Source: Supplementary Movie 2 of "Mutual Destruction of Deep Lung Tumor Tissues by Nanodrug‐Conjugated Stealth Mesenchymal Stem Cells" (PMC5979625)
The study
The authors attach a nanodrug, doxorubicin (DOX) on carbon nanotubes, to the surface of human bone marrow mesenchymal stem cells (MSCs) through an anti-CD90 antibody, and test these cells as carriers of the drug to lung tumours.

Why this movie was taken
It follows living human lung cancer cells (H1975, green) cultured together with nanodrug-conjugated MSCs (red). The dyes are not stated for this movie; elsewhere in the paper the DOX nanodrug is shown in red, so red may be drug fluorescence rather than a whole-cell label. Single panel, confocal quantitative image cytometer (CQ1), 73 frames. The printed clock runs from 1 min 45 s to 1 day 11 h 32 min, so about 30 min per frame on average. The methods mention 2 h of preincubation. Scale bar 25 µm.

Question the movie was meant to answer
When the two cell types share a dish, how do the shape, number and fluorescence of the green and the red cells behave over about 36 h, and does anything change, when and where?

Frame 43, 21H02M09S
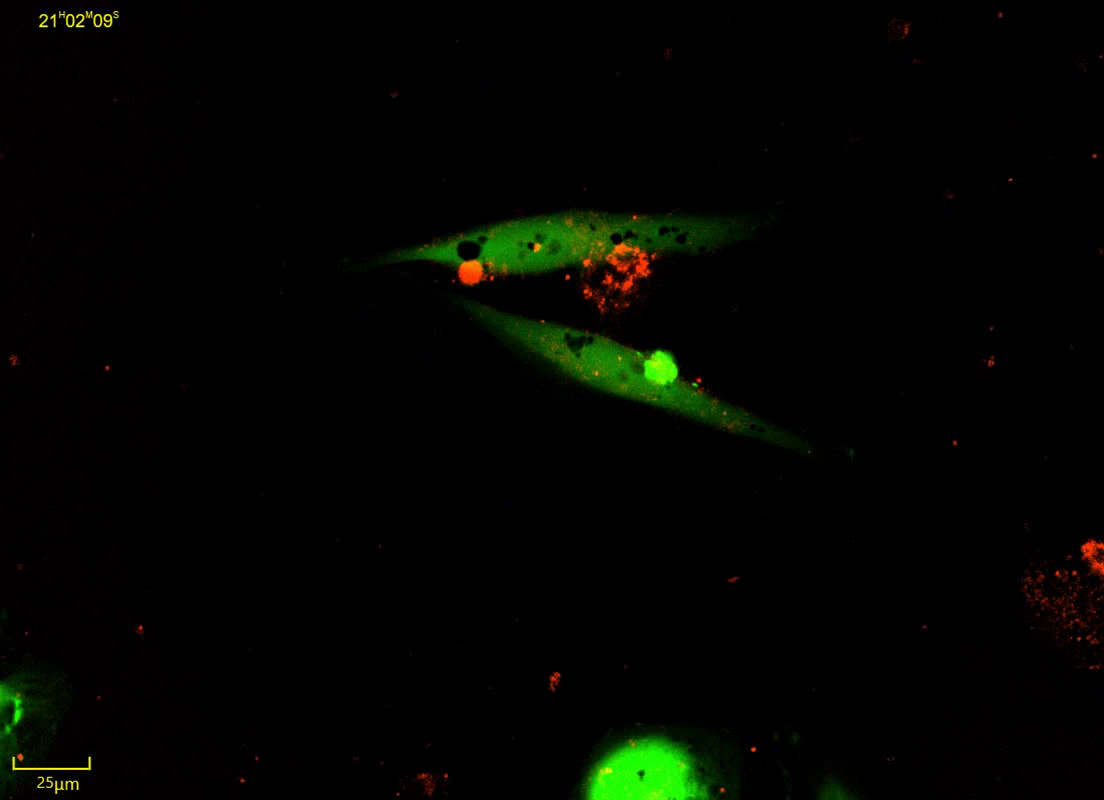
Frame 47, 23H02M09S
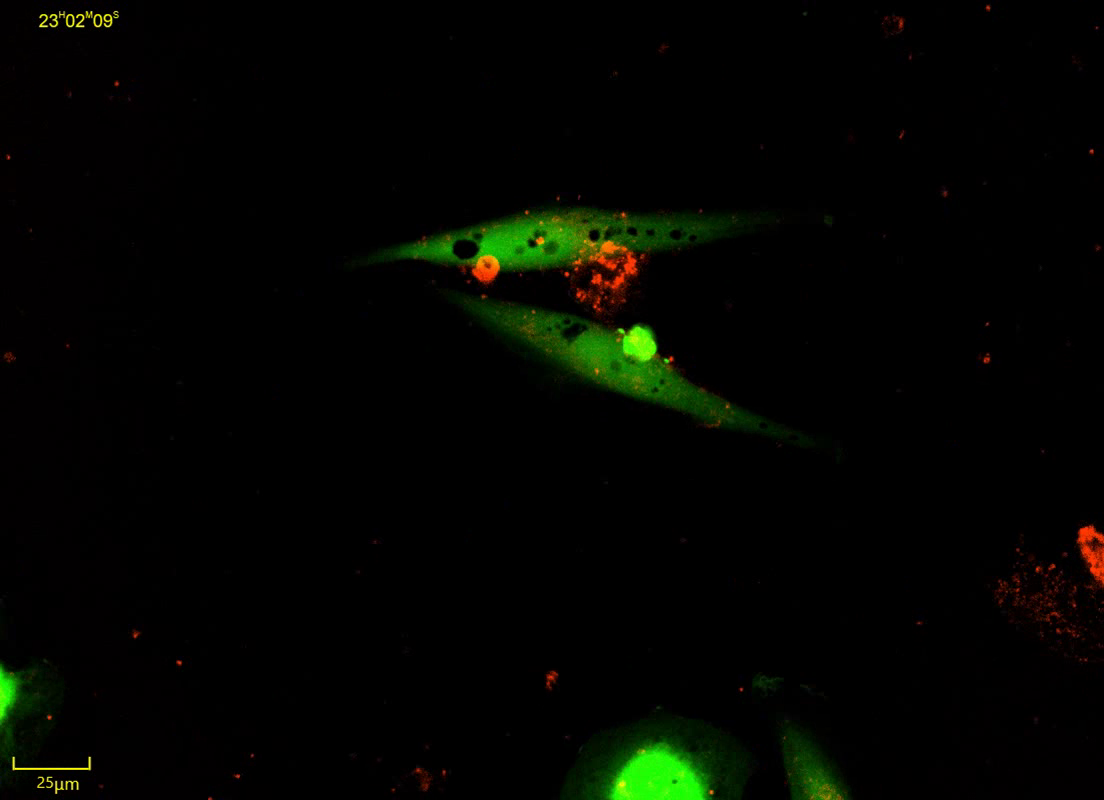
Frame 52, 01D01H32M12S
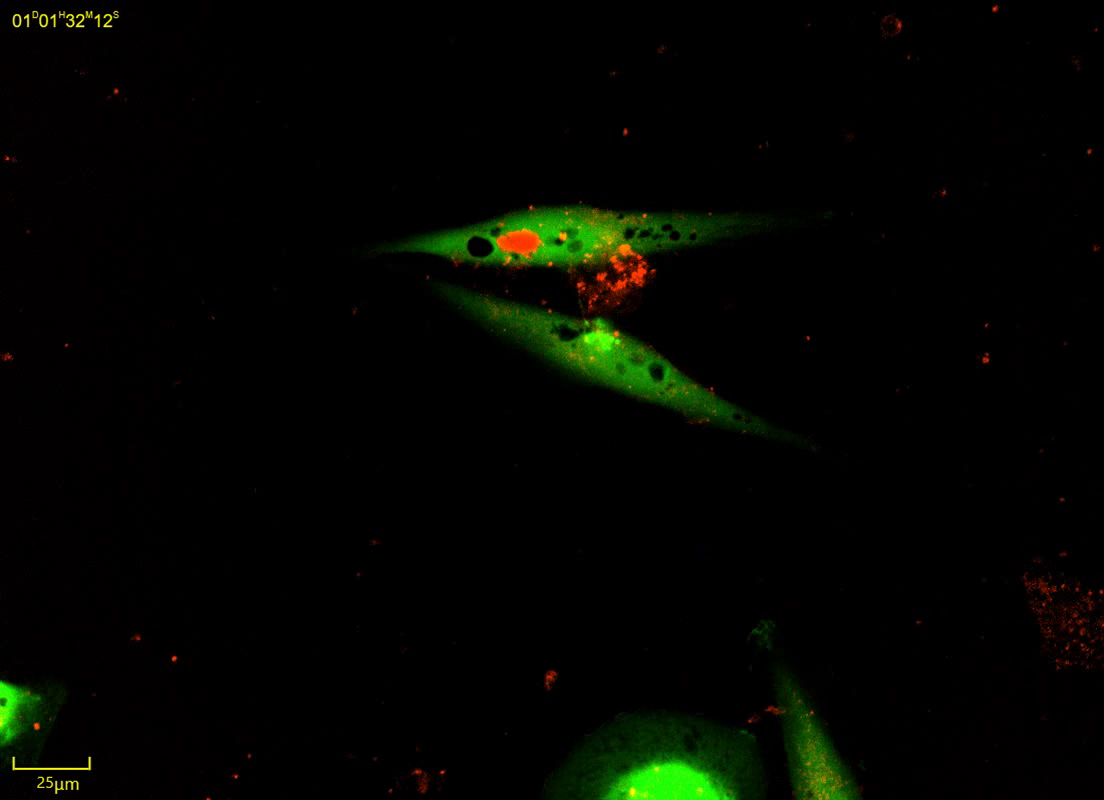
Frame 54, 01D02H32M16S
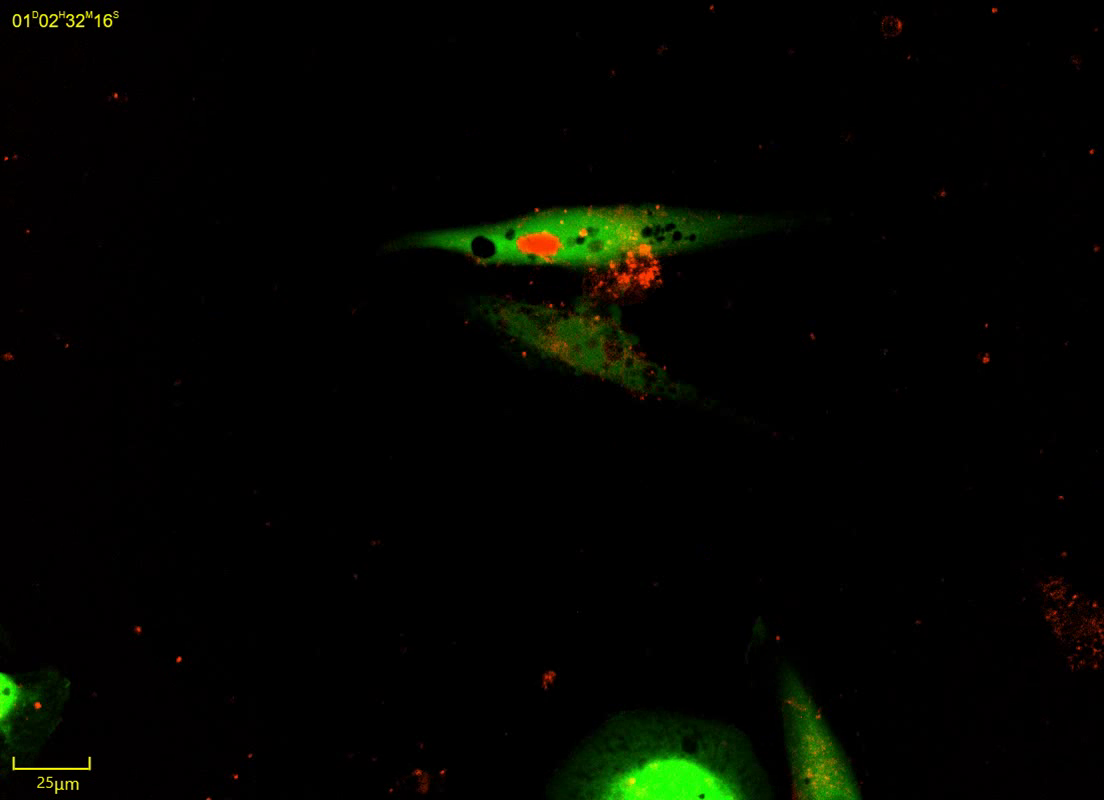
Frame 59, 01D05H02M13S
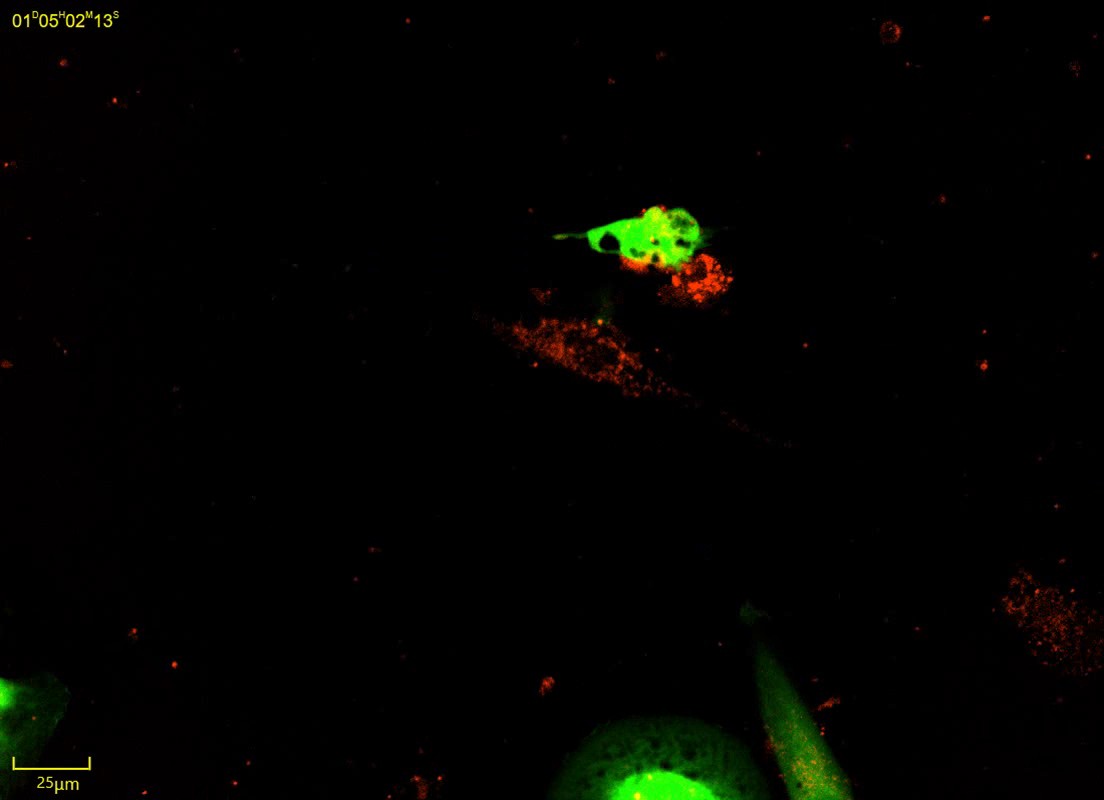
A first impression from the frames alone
A drug-filled carrier nucleus enters a living tumour cell, rotates about 120° and displaces its cytoplasm. Seen: the body lies at the tumour cell's margin at 23H02. At 01D00H02 it lies obliquely, one end blended with tumour label and the other drug-bright with a thin labelled rim. By 01D01H02 it excludes nearly all label, turns along the cell axis and stays there until 01D04H32. Known: entosis and phagocytosis create cell-in-cell structures. Inference: the tumour cell may engulf a whole carrier or its nuclear remnant, a delivery route distinct from free drug release. No vacuole-like halo separates the two, so a deep pocket or a nucleus pressing from below remains possible.

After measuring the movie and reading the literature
Tumour cell takes in a large drug-bright body
In one filmed case, a lung cancer cell touches an immobile, drug-bright capsule about 15 µm long, holds it at its edge for about 10 hours, then appears to take it in whole and turn it lengthwise about five hours before the cell rounds up.

What is missing comes first: there is no z-stack, membrane dye, DNA stain or MSC marker, so neither closed uptake nor the carrier origin can be tested, and this is one event.

The event is real in the pixels and began long before the listed frames. From frame 1 a red capsule, about 15.5 x 6.8 µm, lies left of the upper tumour cell. It neither crawls nor changes shape for 12 h. As the cell's thin tip nears at frames 26-28 it swings and ends up at the cell. For about ten hours it rides along the cell edge, mostly with a smaller, rounder profile.

Between frames 47 and 52 it moves inside the outline. At frame 49 one end is mixed with tumour green and the other nearly free of it; the lower side of the green ring is still open. From frame 51 to 58 green surrounds it in every direction while only about 10% remains over it. The axis turns 119° in 1.5 h. The body then travels with host inclusions, relative steps falling from 4.35 to 0.93 µm rms. Clipping, drift and focus do not explain this.

In a census, 8 of 38 green-touching body-frames in this movie show a ringed, green-excluding body, all the same body; Movie 1 gives 0 of 35. Movie 3 has no such bodies to test. After the host rounds, a red body of similar size is present, but at frames 61 and 63 it does not exclude the now very bright green, which speaks against simple retention in a pocket of its own.

I read this as uptake of an inert body by a living tumour cell (about 70%), with a deep pocket as the main rival. A carrier nucleus is plausible: DOX fills MSC nuclei in Figs 2a and 6c. But Movie 1 has many compact red clumps and the paper measures only 0.38% apoptotic MSCconjugate at 24 h (Fig 4b), so a nanodrug aggregate is nearly as likely. Cause and consequence are untested: the neighbour lost its green first without a body, and no drug spreads into the host beyond display bleed.

In the passages and figures read, the source paper uses the movies for apoptosis and leaves the transfer mechanism open. The nearest paper opened shows live cells engulfing dead ones; doxorubicin-treated tumour cells engulfing neighbours is also known. What is left as new is a single, unproven case in a drug-carrier co-culture.

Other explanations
1. Deep surface pocket, or body pressed in from below, with no closed vacuole (22%). For: no z-stack or membrane dye; ring open below until frame 51; no exclusion at frames 61 and 63. Against: mid-axis green about 1 inside a bright cell, full ring in frames 51-58, lock-in.
2. Pure overlay above or below (under 4%). Against: overlay keeps green at frames 36 and 48; frames 51-58 do not.
3. Entosis by a live carrier (about 2%). Against: immobile and unchanging for 12 h, moves only once the tumour tip comes near.
4. Cell fusion (under 1%). Against: body stays sharp-edged; host diffuse red/green stays 0.22-0.26, i.e. display bleed.
5. Host nucleus filling with DOX (under 1%). Against: body followed from outside the cell.
6. Clipping, focus or drift artefact (under 2%). Against: unclipped pixels, vacuole and debris controls.

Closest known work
Nearest: PMC6695441 (opened, passages). Live green cells engulf dead red cells; it cites necrotic cancer cells being engulfed by homotypic or heterotypic live cells, and cannibalism in cultured small cell lung cancer. Same: non-professional uptake of dead cells. Left as new: one drug-fluorescent body in an MSC-carrier co-culture, followed from capture to host rounding, with turning.
PMC9632905 (opened, passages): doxorubicin-treated tumour cells engulf whole neighbours in live imaging; prey are tumour cells.
PMC5101832 (opened, passages): MSC and embryonic stem cell entosis or fusion by time-lapse; the MSC is the outer cell and a large vacuole is described.
PMC8241180 (opened, passages): DOX-loaded MSCs; killing attributed to released drug.
PMC8325834 (not opened, abstract): cancer lines engulf leukocytes.
PMC11025115 (not opened, abstract): shape and orientation in wrapping of rod-like particles.

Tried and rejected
Entry causing host death: unsupported. The host rounds about 4-5 h after enclosure, but the lower cell, with no such body, loses its green first (frames 54-55).
Drug leaking from body into host: diffuse red/green flat at 0.22-0.26, no different from display bleed.
Movie 1 as a replicate: came out against.
Persistent exclusion after rounding: came out against at frames 61 and 63.
Enclosure at frame 49: narrowed to frame 51 by the sector test.
Debris search window was misplaced at first; corrected in a check.
Searches for MSC cannibalism and carrier engulfment found no matching report; absence is weak evidence.

